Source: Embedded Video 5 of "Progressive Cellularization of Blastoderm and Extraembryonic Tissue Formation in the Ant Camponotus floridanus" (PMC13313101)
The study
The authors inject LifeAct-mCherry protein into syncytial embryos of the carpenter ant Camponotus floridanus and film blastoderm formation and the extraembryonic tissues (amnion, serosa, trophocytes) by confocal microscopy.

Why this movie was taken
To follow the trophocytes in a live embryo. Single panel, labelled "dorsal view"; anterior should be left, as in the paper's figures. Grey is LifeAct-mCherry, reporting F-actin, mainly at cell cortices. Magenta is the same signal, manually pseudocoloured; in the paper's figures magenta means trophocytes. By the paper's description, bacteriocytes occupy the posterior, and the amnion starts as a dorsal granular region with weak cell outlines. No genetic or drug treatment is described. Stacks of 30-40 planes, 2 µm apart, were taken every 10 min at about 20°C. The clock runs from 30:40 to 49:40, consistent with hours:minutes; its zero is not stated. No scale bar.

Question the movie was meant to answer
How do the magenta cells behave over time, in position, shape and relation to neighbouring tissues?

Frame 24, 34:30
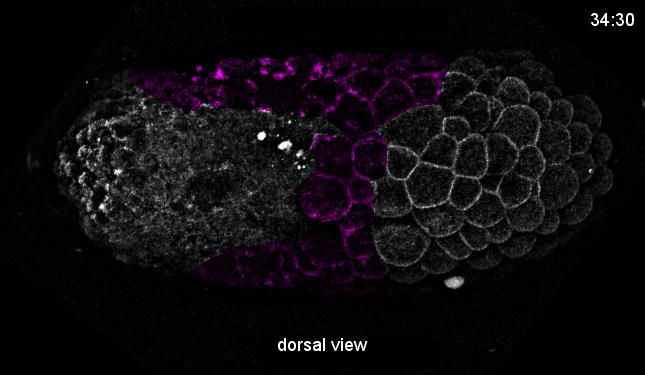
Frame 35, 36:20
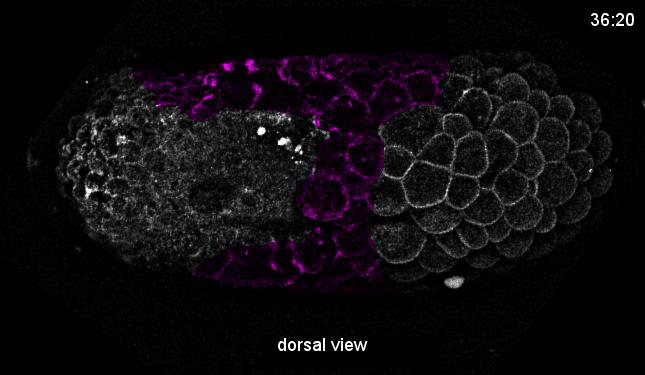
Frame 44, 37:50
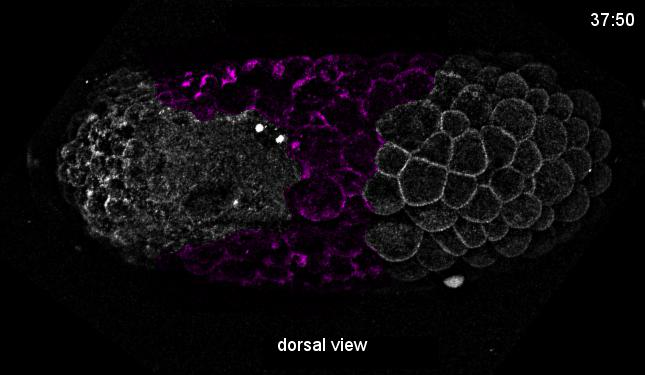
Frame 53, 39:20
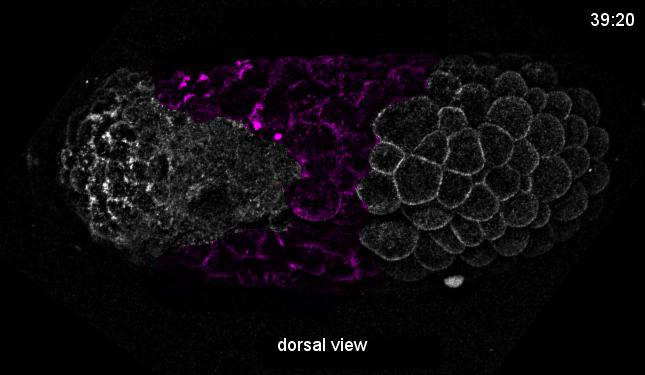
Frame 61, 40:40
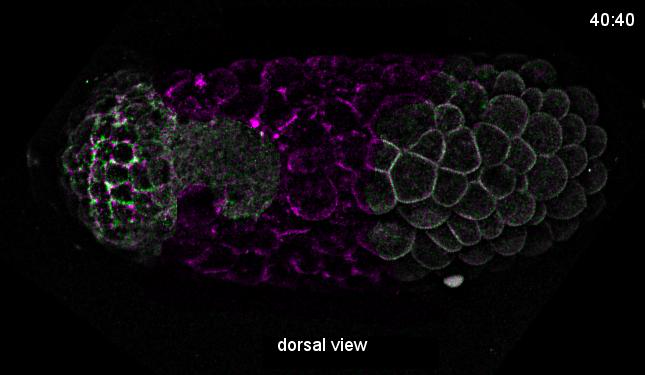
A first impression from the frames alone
The granular layer gives way at both ends as cells appear in place, without obvious concentration of its actin. Seen: cap outlines appear within granular surface at the front, and trophocyte outlines appear in it at the sides and rear. A dark oval within the field stays almost still from about 32:50 until it is assigned to a trophocyte near 39:50-40:30. The remaining granular surface looks similarly grainy and not clearly brighter as it shrinks. Inference: a thin sheet contracting in its plane would be expected to concentrate cortical actin, so a thin layer being thinned, submerged or uncovered over cells already lying below fits better than crawling or simple contraction. Both neighbouring tissues emerging through one layer suggests that the layer may initially overlie more of the dorsal side than its outlined field.

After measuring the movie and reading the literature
Ant amnion probably disappears under neighbours, not above
In one live ant embryo the grainy sheet on the back shrinks partly by compacting and partly by losing ground at its edges; the source paper's fixed sections put it below the feeder cells that close over it, so the idea that it thins away above hidden cells probably has the layers upside down.

The back of this ant embryo carries a granular field, the presumed amnion, which shrinks over 19 hours between serosa in front and trophocytes at the sides and rear. The first reader proposed a veil thinning over cells already beneath it. The decisive test, reslicing the stacks, cannot be run, and there is only one dorsal embryo.

Video 1's dorsal panel is that same embryo without colour and in register, so I could look beneath the manual magenta. The dark oval is real, precedes the movie, and moves less than its width over frames 16-60. It shows no step at frame 55, when it is coloured as a trophocyte. At the cap, outlines sharpen in 3 of 3 followed patches, while those patches travel 22-33 px rearward.

The claim that actin does not concentrate is only roughly right. Texture tracking, checked on synthetic contractions, shows the interior converging in 9 of 10 hourly windows, to about 74% of its area by frame 60. Core brightness rises 32% raw, mostly before frame 24. That is comparable, though a projection is not a density measure. The outlined field falls further, to 40% by frame 55, on an approximate mask. Simple contraction therefore looks insufficient, as the reader argued.

How is the rest lost? Evidence within the movie is mixed. Kymographs show bright trophocyte edges sweeping medially, and one cell tracks clearly about 57 px from outside the field to inside it. But of five tracks two were not cells, one hardly moved, and one led back into granular surface. The border test found slow trophocytes beside a jumping hand-drawn edge, which is inconclusive and, if anything, favours appearance in place.

Layer order comes from the paper, not from this movie. Its text says trophocytes seal over the amnion, stage-6 sections show amnion beneath them, and the schematic agrees. The oval is nearly as dark as trophocyte interiors hours before its label, which an intact layer above should prevent if this is a maximum projection (inference). The veil above hidden cells is therefore unlikely, while loss at the margins survives.

One unreported detail remains. The oval lies near the footprint of one large outlined cell that entered the amnion many hours earlier. Whether they are the same, and whether the oval ends as a cell or a gap, is untested. Dorsal closure itself is already in the source paper, so interest is low.

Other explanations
1. First reader's model, a granular layer above hidden trophocytes that is uncovered: about 0.15 as main mechanism. For: the oval long predates its label; area loss exceeds compaction; slow trophocytes beside a fast border; 1 of 5 tracks leads back into granular surface. Against: the layer order in Fig 3p'; the oval is nearly as dark as trophocyte interiors (about 13-14 against 9-12) hours before labelling. If the movie is a maximum projection (inference), an intact layer above would not leave it dark.
2. Pure in-plane contraction: about 0.1. For: convergence and rising brightness. Against: accounts for about a quarter of area by frame 60; but margins were not sampled and the area mask is approximate.
3. For the oval alone: a gap, pit or thin spot later filled or covered, about 0.5. For: it becomes the darkest patch, gains bright rims at frames 61-66 and narrows by 74-76 as outlined cells enter beside it. Against: at frames 76-79 an outlined cell occupies the same place, so it may be that cell.
4. Focus, bleaching or drift artefact: below 0.05. The oval is local and lasts about 14 h; bleaching is global (bacteriocytes 24.3 to 16.7).
5. Pseudocolour artefact: explains the label date at frame 55, not the oval.

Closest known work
PMC13313101 (opened; source, and the nearest): same embryo, same closure, amnion covered by trophocytes, with fixed sections. What is left as new: kinematic numbers and the oval's history, in 1 embryo.
PMC6231767 (opened, passages only; Megaselia): serosa separates from the neighbouring amnion and spreads freely, shown by tracking. Same: an outer extraembryonic sheet advancing over other tissue. Differs: serosa, not trophocytes, and a fly.
PMC4786423 (abstract only; Tribolium): amnion and serosa form a bilayer, against an earlier intercalation idea. Similar caution about layering; different stage.
PMC7645651 (abstract only; Tribolium): serosal epiboly and gap closure; related border mechanics.
Chen et al. 2025 (Qeios developmental table) did not appear in the searches and was not read.

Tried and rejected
A check failed (library) and a check returned nothing; redone in checks. Debris tracking in a check used a wrong box; redone in a check. Border speed against tissue speed: hand-drawn masks jump by +22 then -21.5 px/h in consecutive windows, so inconclusive; where it points, it does not support my reading. Backward tracking: only 1 of 5 tracks was a clear entering cell. Strain fits after frame 66 rest on 15 or fewer windows and are not used. Bacteriocyte ratios are given beside raw values because that reference may change. Search for a replicate: none exists in the files.

